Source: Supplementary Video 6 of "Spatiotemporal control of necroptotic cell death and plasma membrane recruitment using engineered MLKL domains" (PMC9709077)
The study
MLKL is the executioner protein of necroptosis, a form of programmed cell death. The authors fused residues 1–140 of human MLKL, with an N-terminal FLAG tag, to CRY2olig, a plant photoreceptor variant that oligomerizes in blue light, so that MLKL can be activated by light. They use it to study how cells respond to MLKL activation.

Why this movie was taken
To test whether activating MLKL with light affects PKC signalling in the same cell. HEK293T cells express both FLAG-MLKL-CRY2olig-mCherry (left panel, labelled Flag-MLKL) and the GFP-tagged C2 domain of PKCγ (right panel, labelled PKCgamma-C2), a sensor read by where its signal lies in the cell. Both panels are greyscale and show the same field. Cells were exposed to 488 nm light; live spinning disc confocal imaging. The printed clock runs from 00:00 to 08:15 (read as min:s), 100 frames, about 5 s apart. The exact moment of light onset on this clock is not stated; it is probably at or near 00:00. No scale bar.

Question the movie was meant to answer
Does the distribution of either protein change after light exposure, and if so when and where?

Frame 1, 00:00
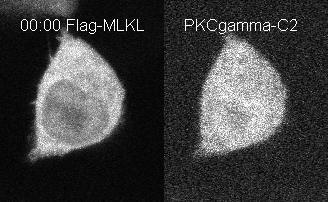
MLKL is the executioner of necroptosis. Normally the kinase RIPK3 phosphorylates its pseudokinase domain, freeing the N-terminal four-helix bundle to oligomerize, bind phosphoinositides and damage the plasma membrane. This construct keeps only the N-terminal region, and CRY2olig clustering in blue light replaces the upstream signal. The PKCγ C2 domain reports the possible consequence: in other cells it binds phosphatidylserine and PIP2 at the inner plasma membrane when cytosolic Ca2+ rises. Its relocation would therefore suggest a Ca2+ rise, for instance by entry through a leaky membrane, but would not show PKC kinase activity directly.

At the start both proteins look unrecruited. MLKL fills the cytoplasm evenly, with no clusters or distinct rim at the cell edge, so any oligomers are too small or too few to see. It is weaker in the large nucleus, probably because a fusion of roughly 100 kDa crosses nuclear pores poorly. The smaller C2 sensor spreads through cytoplasm and nucleus, with a slightly dimmer patch that may be a nucleolus, and it too lacks a rim, consistent with low resting Ca2+. The cell keeps its tapered, attached shape and shows no swelling or blebs, so its membrane appears intact.

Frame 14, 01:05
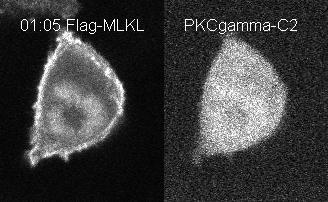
Light-activated MLKL has moved from the cytosol to the plasma membrane, very fast: an uneven rim is already present by 00:05, and the cytoplasm loses more than half of its signal by 00:45 before levelling off. This fits diffusion and capture. CRY2olig probably clusters the helix bundles, so many weak contacts with phosphoinositides add up to stable binding; in HeLa cells a related MLKL fusion fails to reach the membrane when its CRY2 part cannot oligomerize (PMC11967802). The brighter spots along the rim may be oligomer clusters, though folded membrane could look similar.

Nuclear MLKL is left behind, supporting slow passage through nuclear pores, which clustering would slow further. Its total barely changes, yet within about 30 s it rearranges: the dark centre, probably a nucleolus, dims by about a quarter while the surrounding lobes brighten slightly. MLKL probably oligomerizes in the nucleus too and is excluded from dense regions.

The PKCγ C2 sensor stays diffuse in cytoplasm and nucleus, with only a first faint gain at the tip and foot by 01:05, and the cell keeps its shape without swelling. A smaller Ca2+ rise may already be under way, because in the paper's companion cells carrying GCaMP6 the signal starts climbing 20–25 s after light onset. This sensor probably needs more Ca2+ before it binds membrane.

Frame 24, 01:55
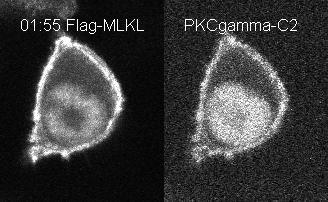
Cytosolic Ca2+ has probably risen further, because the PKCγ C2 sensor now leaves the cytosol for the plasma membrane. The cytoplasm begins to dim against the nucleus at about 01:10, a rim is visible around most of the edge by 01:30–01:40, and by 01:55 the rim is strong and the cytosol holds less than a fifth of its starting signal. Ca2+ would bridge C2 to phosphatidylserine and PIP2 on the inner leaflet. The tip and the foot gain C2 first, and the flank between them follows about 15–20 s later. That could mean earlier entry there, but tapered ends also have more membrane per volume, so a cell-wide rise remains possible.

MLKL was at the membrane about a minute earlier, so this order fits Ca2+ entry once oligomers have made the membrane leaky. In companion cells, GCaMP6 has nearly reached its plateau by 01:10, which supports a Ca2+ rise before C2 binds. Release from internal stores could also contribute, and one cell cannot prove that MLKL is the cause.

Nuclear C2 stays behind, probably because it finds few accessible target lipids there and exits through pores more slowly than cytosolic C2 is captured. The MLKL rim looks smoother and more continuous, while the cell remains attached without swelling or blebs, so Ca2+ signalling precedes any visible collapse.

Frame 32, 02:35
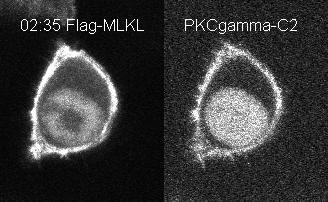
The cell is starting to pull in and round up while Ca2+ probably stays high. From about 02:00 its pointed tip draws back and blunts, and by 02:35 the cell is about 15% narrower just below it. Faint strands remain beyond the tip; some were there before contraction, so they are probably retraction fibres or old attachments to the neighbouring cell. One flank has moved inward while the opposite one bows slightly outward. Raised Ca2+ could drive this by activating myosin through calmodulin and myosin light-chain kinase, or by weakening adhesions; neither is measured here. The smaller profile does not suggest swelling, although rounding could also change the slice being imaged.

The C2 sensor remains at the membrane and its cytosolic pool empties further, which favours a sustained Ca2+ rise over a brief pulse. Nuclear C2 still stays behind. MLKL also holds its rim, with a dim cytosolic remainder. The rim thickens and roughens near the retracting tip in both channels, probably because slack membrane is folding there rather than because more of each protein is binding. No clear blebs or rupture are visible.

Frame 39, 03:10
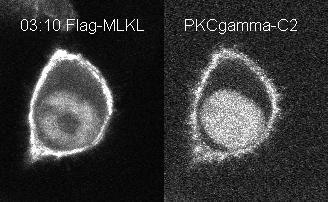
The plasma membrane is remodelling while both proteins stay on it. Contraction has slowed: the blunted tip draws in only slightly further, and the opposite corner still anchors the cell by a tapered foot. The C2 sensor's rim, fairly crisp at 02:35, becomes broader and frayed, with short, fine projections along both flanks by 03:00–03:10. These are probably retraction fibres, microvillus-like folds or small filopodia, as a shrinking cell must store its surplus membrane.

MLKL shows these projections only faintly and keeps a smoother rim, locally doubled along one flank, which suggests a fold or ruffle. Its large oligomers may enter thin projections less readily than the small C2 domain, though different display contrast in the two channels could give the same impression.

C2 has not returned to the cytosol, so Ca2+ probably remains high, and its nuclear pool is still retained. Neither nuclear pool has visibly drained away, which argues against gross rupture; a leak of ions alone would remain invisible here.

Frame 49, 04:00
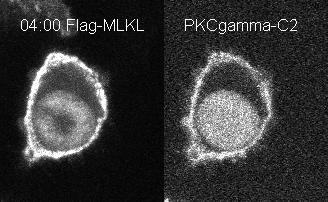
The cell surface is now crumpling locally while overall contraction nearly pauses: the profile has hardly shrunk since 03:10, and inward movement of one flank is matched by outward movement of the other. From about 03:25–03:35 faint, rounded bulges appear just outside the MLKL rim along the flanks, and by 04:00 the C2 sensor marks a small knob on one flank and a broader swelling on the other. The foot also curls into a tiny ring. These may be early blebs, where membrane lifts off the actin cortex. Pressure built up by the earlier contraction would favour this, as would weaker membrane–cortex links if MLKL and C2 occupy PIP2; ruffles or folds remain possible.

MLKL's rim opposite the knob thickens into a double, beaded band with a sharp kink, probably surplus membrane folding inward, although oligomer clusters or membrane uptake could add beads. In other necroptotic cells, ESCRT-III sheds damaged membrane, but no detached vesicle is clear here.

C2 stays on the membrane with little cytosolic return, so Ca2+ probably remains high. Both nuclear pools persist, again showing no sign of gross rupture.

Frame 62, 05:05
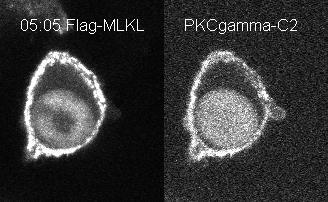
The cell is now blebbing, and individual blebs come and go within a minute. The knob on one flank swells into a small C2-rimmed bubble, largest at about 04:15–04:20, then shrinks to a slight bump by 05:05, behaviour that favours a bleb over a fixed fold. In other cells, a new actin cortex forms under bleb membrane and is thought to be pulled in by myosin (PMC4632591). On the opposite flank, a bulge emerges around 04:35–04:40 and extends within about 25 s into a rounded bulb on a narrow neck. It could retract or be shed, but it still looks attached. Contraction has resumed as well: the cell's profile loses about 6% over this minute.

C2 outlines the bulb clearly, at nearly half its level on the main rim, so its membrane probably offers anionic lipids with Ca2+ still high. MLKL there reaches only about 15% of its own rim level and looks like a faint, even fill, which strengthens the idea that large, slow oligomers enter new protrusions poorly while C2 rebinds quickly. MLKL's beads spread around the apex and the doubled flank, consistent with further clustering or folding.

Nuclear MLKL is unchanged, whereas nuclear C2 has begun to dim slightly, perhaps because it is slowly leaving for the membrane. There is no sign of gross rupture.

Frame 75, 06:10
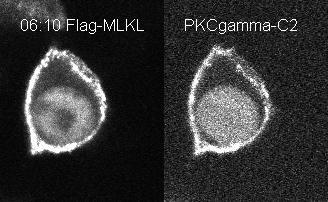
The cell takes back its large bleb, so its actomyosin cortex is probably still working and supplied with ATP. The C2-lined bulb loses its round outline by about 05:25, narrows to a short spike by 05:50–06:00 and is nearly gone by 06:10. No detached piece appears, which favours retraction over shedding, although a fragment could leave the imaged slice.

On the upper flank, MLKL's doubled rim opens into two layers from about 05:40, with a straighter, beaded inner band and a dimmer outer edge. C2 also marks the inner band, so this is probably folded or ruffled plasma membrane rather than MLKL clusters alone; an enclosing, endocytic fold is possible, but no vesicle pinches off. Elsewhere the surface tidies: the foot tightens to a point, the opposite flank smooths and the apex sharpens, suggesting renewed tension.

C2 stays on the membrane, so Ca2+ probably remains high, and both nuclear pools persist without swelling or gross rupture.

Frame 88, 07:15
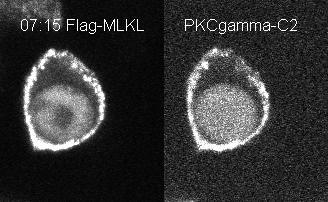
The cell keeps rounding up, now slowly, and no bleb is open; small inward folds are the clearest surface change. The pointed foot shortens and blunts, most clearly from about 06:40, so this anchor is probably yielding to cortical tension or losing adhesion.

On the shoulder beside the apex, a faint spot just inside the rim becomes a compact, bright knot by about 06:40 and persists. Both C2 and MLKL mark it, which favours a membrane infold over an MLKL cluster alone. It could be an early step in membrane uptake, but it still touches the rim.

On the opposite flank, the folded inner band breaks up into separate MLKL beads, while C2 there becomes dim and diffuse toward the apex. The fold is probably flattening or tilting out of the slice, and the remaining beads may partly be MLKL oligomers.

Elsewhere C2 holds the membrane and the cytosol stays depleted, consistent with Ca2+ still being high. Nuclear C2 keeps fading, now about a fifth below its starting level, while nuclear MLKL does not fall. A leak through a torn membrane should empty the cell faster than this, so slow exit through nuclear pores and capture at the membrane is more likely.

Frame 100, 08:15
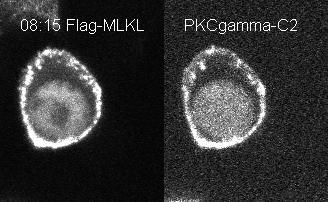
The cell ends the movie still remodelling its surface, with both proteins held at the plasma membrane. From about 07:30, the shoulder below the C2-marked knot bows outward; by 08:15 C2 outlines a broad, dim outer edge there, while MLKL stays mostly in bright beads further in. This is probably a shallow bleb or ruffle, so the cell can still bleb even though contraction has almost stopped.

The knot now looks detached from the outer membrane, perhaps because that membrane moved outward around it. It could be a fold or an internalized vesicle; one slice cannot tell.

MLKL's rim is now beaded across the half of the cell nearest the tip but remains continuous around the other end. Local folding probably contributes, alongside oligomer clustering. C2 also brightens again in patches on the opposite flank, fitting folded membrane there.

C2's cytosolic pool stays depleted more than six minutes after recruitment, consistent with lasting Ca2+ elevation. Its nuclear pool is now about a quarter below its starting level, while nuclear MLKL has not fallen and the C2 rim stays bright, so the sensor is probably still draining slowly from nucleus to membrane. The persisting nuclear pools and intact outline give no sign of gross rupture by the end.

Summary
MLKL kills cells by oligomerizing and damaging the plasma membrane. Here blue-light clustering of CRY2olig stands in for the upstream kinase signal. At 00:00 MLKL fills the cytoplasm and the PKCγ C2 sensor fills cytoplasm and nucleus, with neither enriched at the cell edge. MLKL reaches the plasma membrane by 00:05, and its cytosolic pool falls by about 60% over the next minute. C2 lags by about a minute: it starts leaving the cytosol near 01:10, shows a rim by 01:30–01:40 and is strongly recruited by 01:55, probably because cytosolic Ca2+ has risen and links C2 to anionic lipids. From about 02:00 the cell retracts its tip and rounds up. Contraction pauses around 03:10–04:00 as the surface roughens, then resumes while the cell blebs. It takes back its large bleb by 06:10, so its cortex is probably still working. MLKL's rim becomes beaded near the tip, and a shallow bulge forms by 08:15. Both proteins stay at the membrane. Nuclear MLKL persists and nuclear C2 fades by about a quarter, with no gross rupture.

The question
Yes, both proteins redistribute from cytosol to plasma membrane around most of the cell edge. MLKL moves first (by 00:05) and C2 follows (01:10–01:55); compare 00:00, 01:05 and 01:55. Frames to 08:15 show that neither returns.

The movie answers when and where clearly, but whether MLKL causes the C2 response only partly. The order fits MLKL opening a Ca2+ leak, and the paper's companion movies support it. GCaMP6 rises from 20–25 s after light in MLKL cells. In a co-culture (Video 8), C2 cells separately transfected from the lit MLKL cell keep diffuse C2 from 02:00 until that cell ruptures near 06:00, then recruit it for less than a minute, so light alone does not hold C2 at the membrane. That movie misses the first two minutes, and release from stores is not excluded. This movie follows one cell, and C2 recruitment reports Ca2+ and lipid binding, not PKC activity.

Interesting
1. The C2 sensor's nuclear pool holds steady until about 02:35, then falls by about a quarter by 08:15, while the C2 rim brightens and nuclear MLKL does not fall. It may drain slowly through nuclear pores and be captured at the membrane. Confidence is moderate: the steady early signal argues against bleaching as the main cause, but rounding could contribute. Photobleaching the nucleus, with a nuclear Ca2+ sensor, would test this.

2. The bleb near 05:05 carries C2 at nearly half its rim level but MLKL at only about 15%. Large MLKL oligomers may enter new membrane poorly, leaving blebs less permeabilized. Confidence is moderate, as there is no neutral membrane marker. FRAP of both proteins alongside such a marker would test it.

3. MLKL's rim turns beaded near the tip by 08:15 while the other end stays continuous, and a C2-marked knot lies just inside the shoulder. Oligomers may coarsen, or folded membrane may be internalized as repair. Confidence is low. Super-resolution imaging with an independent membrane dye would separate clusters from folds; an extracellular tracer, with dynamin or ESCRT-III inhibition, would test uptake or repair.

